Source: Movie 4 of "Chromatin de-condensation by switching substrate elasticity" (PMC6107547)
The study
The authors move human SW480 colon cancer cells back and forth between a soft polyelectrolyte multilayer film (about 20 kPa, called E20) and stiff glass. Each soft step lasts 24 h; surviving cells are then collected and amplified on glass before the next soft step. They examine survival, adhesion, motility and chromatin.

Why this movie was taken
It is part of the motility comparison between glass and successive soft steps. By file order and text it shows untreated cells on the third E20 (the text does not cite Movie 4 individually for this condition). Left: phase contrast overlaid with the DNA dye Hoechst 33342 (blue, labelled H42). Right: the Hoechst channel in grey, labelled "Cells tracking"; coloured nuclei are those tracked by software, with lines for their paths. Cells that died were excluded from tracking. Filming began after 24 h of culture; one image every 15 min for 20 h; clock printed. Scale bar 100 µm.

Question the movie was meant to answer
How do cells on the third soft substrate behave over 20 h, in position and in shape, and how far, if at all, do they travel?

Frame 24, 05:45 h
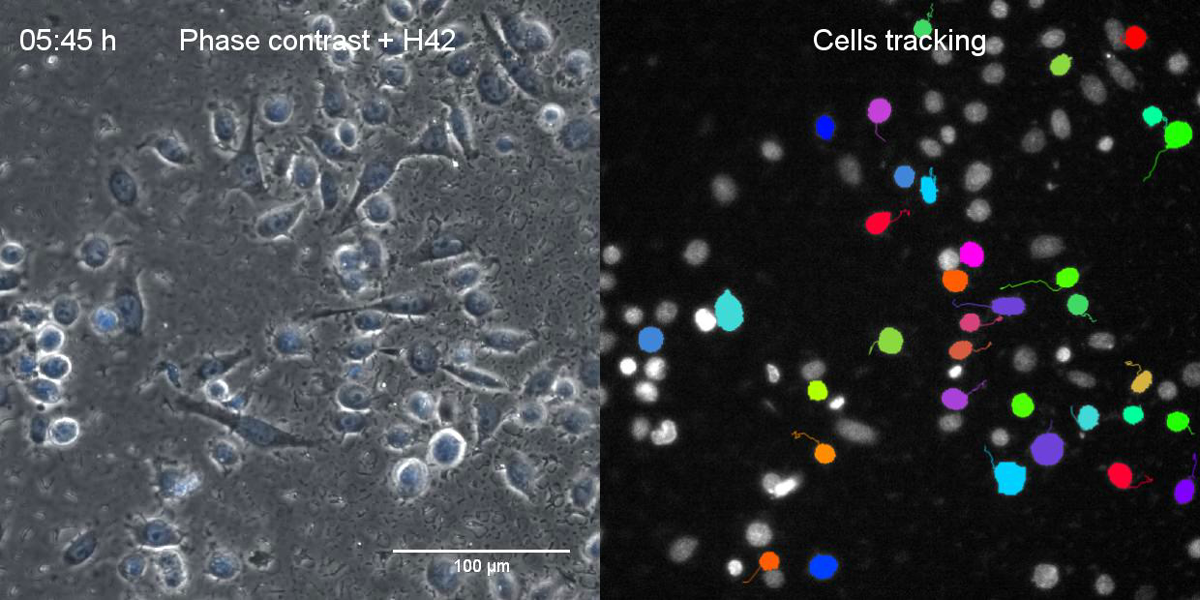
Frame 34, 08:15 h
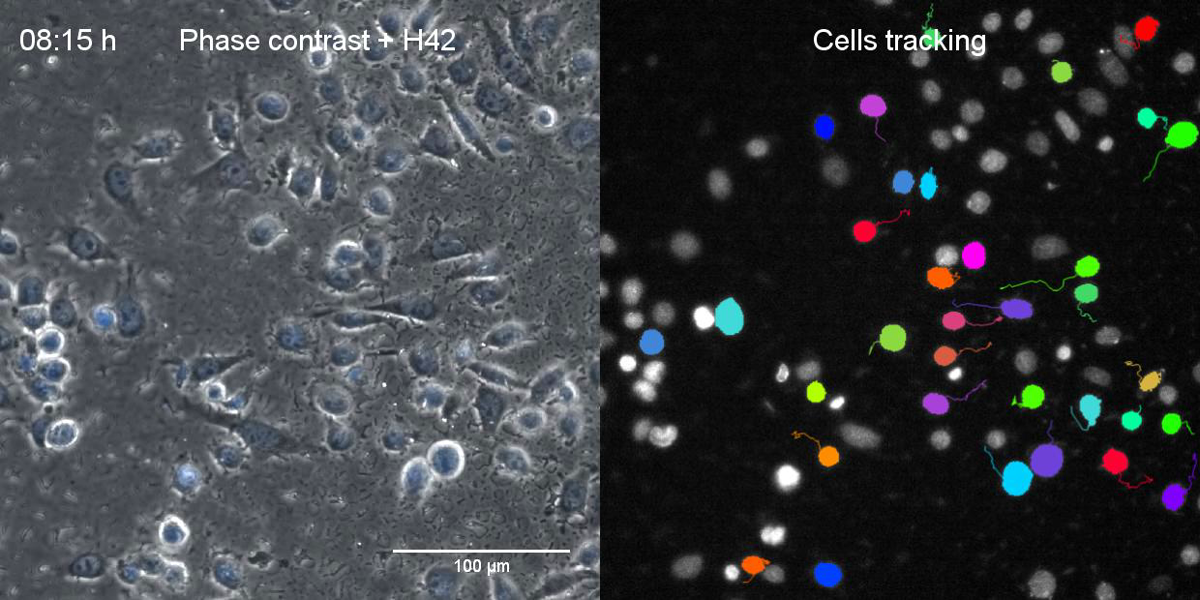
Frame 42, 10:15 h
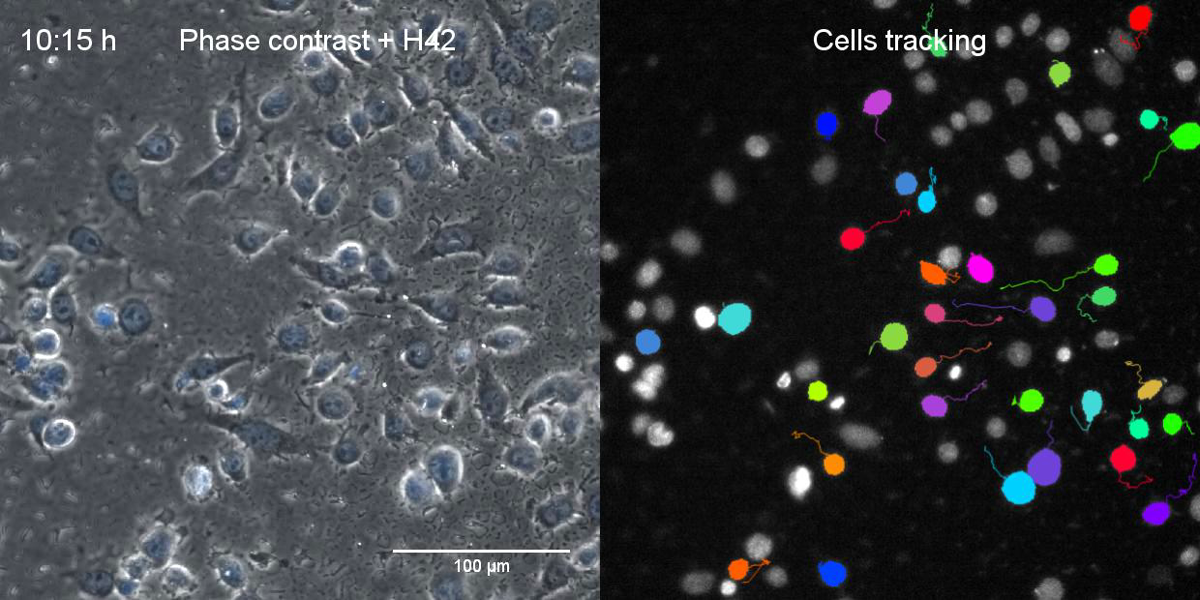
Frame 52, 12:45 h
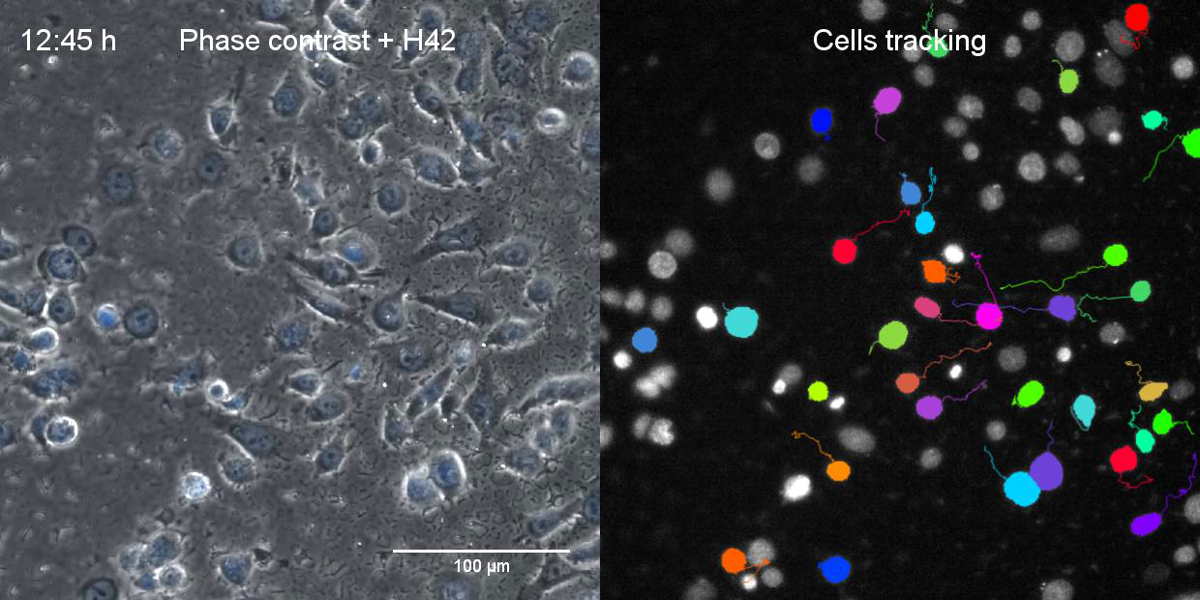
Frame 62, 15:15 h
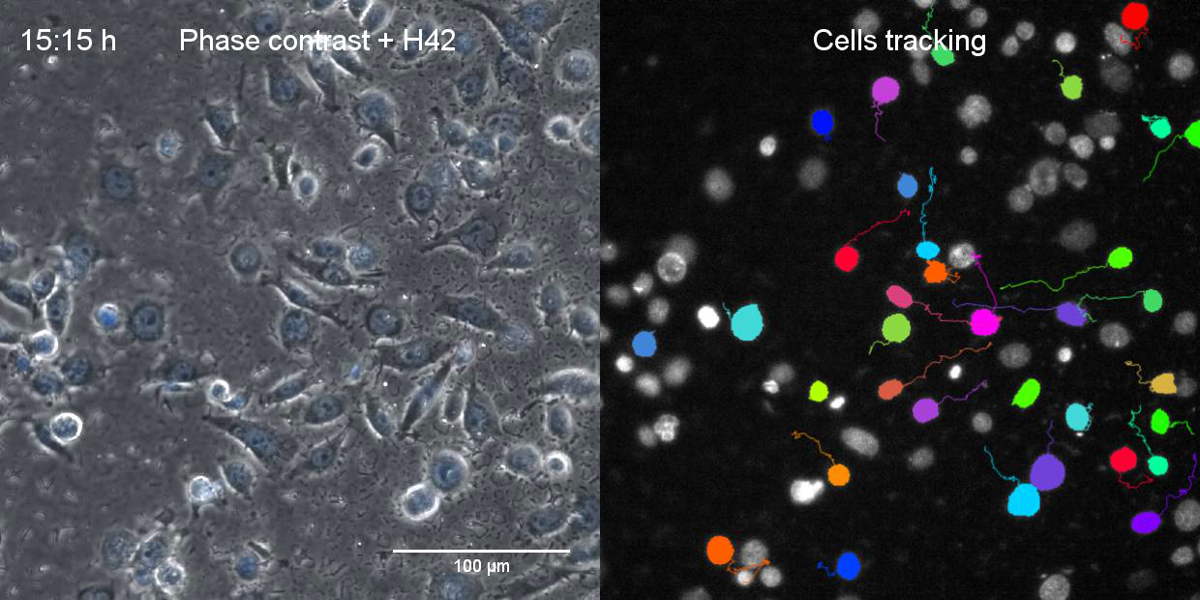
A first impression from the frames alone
A cell that held still for 10 h leaves just as its touching neighbour rounds for mitosis. Seen: the two nuclei sit side by side with almost no net movement for about 10 h. At 10:15-10:45 h the compact cell jumps about 10 µm and keeps moving away, about 27 µm in all. Its neighbour shows a strong phase halo by about this time, a chromatin ring by 11:15-11:30 h and a plate-like bar by 11:45-12:00 h. The notes describe both events but do not link them. Known: mitotic rounding remodels adhesions and generates outward force. Inference: rounding pushed the neighbour or loosened a cell-cell contact, freeing stored tension. Another nucleus touching the mitotic cell stayed, so the effect would have to be selective, and a single coincidence is possible.

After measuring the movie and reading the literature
Cell left before its neighbour entered mitosis
In one pair of touching cancer cells on a soft film, a cell crawled away from a neighbour that later entered mitosis, but it began leaving about two hours before the chromosomes condensed and the neighbour had been round all along, so the images do not support a push from mitotic rounding.

First, what could not be tested: force and cell-cell adhesion were not imaged, and this is one pair of cells. What can be tested is order, and the order speaks against the proposed cause.

What happens. Three cells sit in contact near the centre. One (magenta) keeps its nucleus within about 1.4 µm SD over f21-34. It then creeps away: 2.5 µm by 08:30, 5.1 by 09:00, 8.7 by 10:15, then 3-5 µm per frame, reaching 37 µm by 13:00. The field is stable to 0.2 px per frame then. The neighbour's chromatin is unchanged until about 11:00, condenses at 11:15-11:30 and forms a plate at 11:45-12:15.

Order. The move starts over 2 h before clear condensation and its fast phase 45-60 min before. The neighbour's free-side phase halo is bright from frame 1 to 50 and vanishes only when the cell flattens at about 12:30. The cell was round and unspread for the whole ten hours. The brightening near 10:30 is on the side the mover was vacating. A mitotic rounding in the same field looks different: the lower-left cell goes from spread to round within two frames as its chromatin condenses.

How it leaves. It spreads and leaves thin fibres at its old position, and continues for hours beyond contact. Active migration is my inference from shape. The second touching cell stays.

Repeat test. Of 13 mitoses, 8 gave 11 measurable neighbours. Median outward movement was -0.07 µm against 0.31 in time-shifted windows (p = 0.68; total p = 0.32). Several numbers lean the other way: the index move (25 µm in 2 h) exceeds its 18 own controls and the field's 21.3 µm maximum; moves over 10 µm were 2 of 11 against 3.6%; and two glass neighbours moved more than usual for themselves, by 5-7 µm. The second large mover went inward. So the test shows no group effect but is too small to exclude one.

Paper and literature. The paper says third-E20 cells are mostly motile and switch between round and spread, and this path is visible in Fig. 3A. Division-driven motion is known in confluent endothelium, and mitotic HeLa cells strengthen neighbour adhesion.

Verdict. Stay-then-go movement confirmed in 1 cell; the mitotic-rounding trigger is not supported. Very early loosening of one contact is not excluded. A better lead, untested: 2 of 2 mitoses followed here ended with one visible nucleus and no seen cleavage.

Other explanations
1. Rounding pushes the neighbour (first reader). Wrong order, no rounding step, and the orange cell stays. Positive control, one cell: a spread cell at lower left visibly rounds at f28-30 as chromatin condenses at f30; its one measured neighbour moved 7.8 µm in total but 0.5 outward. About 3%.
2. Early (G2/prophase) weakening of one cell-cell contact frees the mover. Not excluded: no junction marker. Against: contact with orange persists, and force data show mitotic HeLa cells strengthen adhesion to neighbours. About 6%.
3. Reverse cause: loss of the neighbour allows mitotic entry. The order fits; one case, untestable here. About 4%.
4. Drift or tracking artefact. Excluded by drift measurement and phase images. Below 1%.
5. Contact inhibition of locomotion. Known mechanism (abstracts only). These cells had touched for hours, so this is not a fresh collision; it could contribute to the main explanation. About 4% as a separate cause.

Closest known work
Nearest opened: PMC4268690 (passages). Divisions stir surrounding cells in a tightly adherent endothelial monolayer, averaged over 100 isolated divisions. Same idea of division moving neighbours; differs in confluence, in timing (around cytokinesis) and in averaging.
PMC6107547 (opened): reports this motility and the round-to-spread switching; not the neighbour timing.
PMC10104879 (opened, passages): mitotic cells lower matrix adhesion but strengthen adhesion to neighbours, which argues against contact release.
Not opened, search abstracts or openings only: PMC3805547, SW480 segregation abnormalities on soft films; PMC4571092, substrate compliance and cytokinesis; PMC10620154, light-induced mitotic defects; PMC4398973 and PMC5988567, contact inhibition of locomotion.
Left as new: nothing established; one pair whose order of events runs against the proposed cause.

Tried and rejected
First automated run gave no output and was rerun. The first mitosis detector missed the index cell, because its segment included bright surroundings; a looser rule found it, and candidates were then judged by eye, so the 13 mitoses are not a complete census and their onset frames are eye estimates. The whole-annulus halo index rose at f36-44 and seemed to support rounding; splitting it by sector placed the rise on the side the mover vacated. The index cell's linked track was broken, leaving only 18 control windows. The neighbour list for main mitosis k6 held one coloured cell; other neighbours were judged by eye.
Side lead, not the finding: 2 of 2 main-movie mitoses followed (index cell f46-58; lower-left cell f30-42) decondense to a single visible nucleus with no cleavage seen, while most of the 8 glass examples separate into two by eye. A daughter hidden in depth, light or dye damage, and soft-substrate division failure remain open; not tested.

